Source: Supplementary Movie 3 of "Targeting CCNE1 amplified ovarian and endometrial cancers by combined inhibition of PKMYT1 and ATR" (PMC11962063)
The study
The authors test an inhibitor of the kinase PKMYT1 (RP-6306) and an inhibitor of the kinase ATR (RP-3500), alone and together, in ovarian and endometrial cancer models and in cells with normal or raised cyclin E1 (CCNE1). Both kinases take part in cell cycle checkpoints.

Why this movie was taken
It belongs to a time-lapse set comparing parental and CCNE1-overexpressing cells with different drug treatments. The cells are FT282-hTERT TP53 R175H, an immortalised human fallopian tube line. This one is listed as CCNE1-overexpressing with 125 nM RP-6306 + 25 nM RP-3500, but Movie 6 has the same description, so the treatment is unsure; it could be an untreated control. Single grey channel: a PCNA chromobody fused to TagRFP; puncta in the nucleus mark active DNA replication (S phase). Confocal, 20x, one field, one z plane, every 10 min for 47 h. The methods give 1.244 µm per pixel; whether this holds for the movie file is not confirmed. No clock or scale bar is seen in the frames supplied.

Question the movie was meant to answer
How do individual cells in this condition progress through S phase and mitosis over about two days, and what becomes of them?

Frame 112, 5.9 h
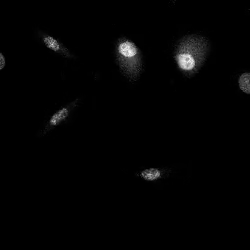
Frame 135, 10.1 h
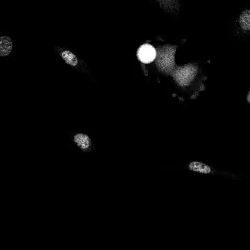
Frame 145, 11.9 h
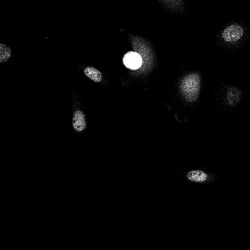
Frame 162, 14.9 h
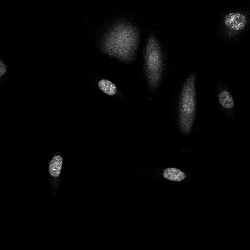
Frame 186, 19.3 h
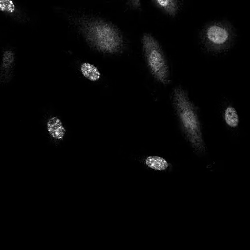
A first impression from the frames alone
The 12.5-14.5 h S phase may include several hours of G1, because the same nuclear texture was staged differently in two generations. Seen: from about 5 to 14 h the mother nuclei are finely granular with dark, nucleolus-like gaps. Bright, separate puncta appear only from about 16-17 h and vanish by about 20-23 h. Their daughters have similar bounded, granular nuclei with dark gaps at 33-38 h, which the notes call G1, then bright puncta from about 40 h; the lower-left daughter is smooth by 44.3 h. The clearly punctate window is therefore similar in both generations, a few hours. Established: early S has many fine foci that a 20x image may blur into granularity. Inference: either the mothers had a much longer G1 and shorter S than stated, or the daughters' early S phase was missed. The short G1 and slow S phase credited to cyclin E1 both rest on this call.

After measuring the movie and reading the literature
Part of the long S phase was probably G1
Measured by one rule, all 6 followed nuclei (3 mothers, 3 daughters) turned clearly punctate only 8.5-12.7 h after division, so the 12.5-14.5 h DNA-copying phase first read from this movie probably includes several hours of G1 and was timed with labels about 30% too long, although no direct replication marker was available to prove it.

What could not be tested comes first: without EdU or a PIP-FUCCI sensor, nobody can say from this movie whether the granular nuclei are replicating, and my scoring was not blind.

The clock is certain. Every sixth frame is a repeat; 283 distinct images at 10 min give 47.0 h from frame 1. The labels stretch 36.2 h (frames 79-340) over 47 h, so the 12.5-14.5 h S phase is 9.6-11.2 h before any restaging.

I followed three mothers (two sisters and a third cell) and three daughters. After division the nucleus is small, then shows dark nucleolus-like holes, then fine and coarse puncta; nuclei followed far enough become smooth before mitosis. Fine-texture skewness turned from hole-dominated to puncta-dominated in 6 of 6 nuclei, at 9.2-12.7 h after division in mothers and 8.5-11.7 h in daughters. Visible S then lasted 5.7-6.5 h in the three mothers and 4.3 h in the only daughter that finished. A sustained hole stage occurred in 5 of 6; the third mother showed it for only two frames, and her S entry depends on the threshold.

From labels 8 to 13 h, mothers match daughters at 33-38 h (63-64% of nearest neighbours using texture, size and cytoplasmic ratio; about half using texture alone); at 14-21 h they do not. The match fails for labels 5-8 h, where mothers have an early hump with stronger skew than daughters. Persistent-texture covariance shows a hump in all six at a similar age, and the mothers' skew falls again for hours, so I doubt it marks S entry, but this counts against the observation as worded.

The best explanation, at about 0.7, is that a third to a half of the mothers' stated S phase was G1, counted as S by a looser rule than was used for daughters. The rival is that early S is missed in both generations: a 20x, NA 0.45 single plane may well hide the first hour or two. Granularity above that of G2 is compatible with it. Other movies help little: the order is visible by eye in selected nuclei of 3 of 5, and a hole stage leading into puncta is clear in one nucleus.

Fig. 5C scores envelope breakdown, not phase length; supplementary figure pages were searched as text, not viewed. Confusion of early S with G in PCNA images is already published, and a better-resolved study of these cells reports shortened G1 and slightly extended S. Six nuclei here do not overturn that. What remains is a caution about timing this one movie.

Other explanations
(1) Most of the hole stage is early S missed in both generations: about 0.25; a missed first 1-2 h: about 0.6. For: small early foci, NA 0.45, one plane, 1.244 um pixels; hole stage more granular than G2; published confusion of early S with G. Against: hours of negative skew in 5 of 6, small nuclei. Even so, staging the generations differently would be wrong.
(2) Mothers alone entered S at labels ~4-5 h: about 0.1. For: their early hump has stronger skew, and texture alone does not match daughters at 33-38 h. Against: it falls back for hours before puncta, nuclei are dim and newly divided, and a covariance hump exists in 3 of 3 daughters at the same age.
(3) Noise, compression or focus alone: about 0.05. Against: the stage follows age in both generations; frame-to-frame r mostly exceeds the null, though not always.
(4) Drug-lengthened S: unlikely. 3 of 3 mothers and the ancestor have a smooth G2 before mitosis; Fig. 5C shows 0% combination-treated versus 100% untreated CCNE1 cells without NEBD in S; Movie 6 shows widespread death. That Movie 3 is the untreated control is inference.

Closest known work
Nearest: PMC4448323 (opened), fixed cells: early S is recognised with low precision because it looks very like G phases, worse in widefield. Same problem; here a live lineage.
PMC5464964 (opened): S onset needs the first small foci, challenging at low resolution; uses rising PCNA instead.
PMC9046089 (opened at passages): same FT282 PCNA-chromobody line, NA 0.75, seven deconvolved planes; untreated CCNE1-high cells have a shortened G1 and slightly extended S versus parental. Numbers not seen.
PMC3447815 (opened): HeLa PCNA chromobody, early/mid/late S at high resolution.
PMC8860095 (opened): RPE1 cyclin E; short G1, longer S, G1 lengthening on adaptation.
Left as new: only the corrected clock and restaging of this one movie, not a biological finding.

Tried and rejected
Texture CV alone: rises with dark holes in G1 and with puncta in S. Texture-only matching: failed for mother labels 2.5-8 h and cannot separate hole stage from G2. Absolute persistence r: registration gives unrelated frames r up to 0.74. Automatic S length in other movies: most episodes excluded or censored, so no WT versus CCNE1 claim. Daughters D46 (S 5.0 h) and D54 (censored) left out of the main comparison: parentage uncertain, and D46's track was bright and saturated for hours; their S entry (10.3 and 8.8 h) does not contradict the rest.

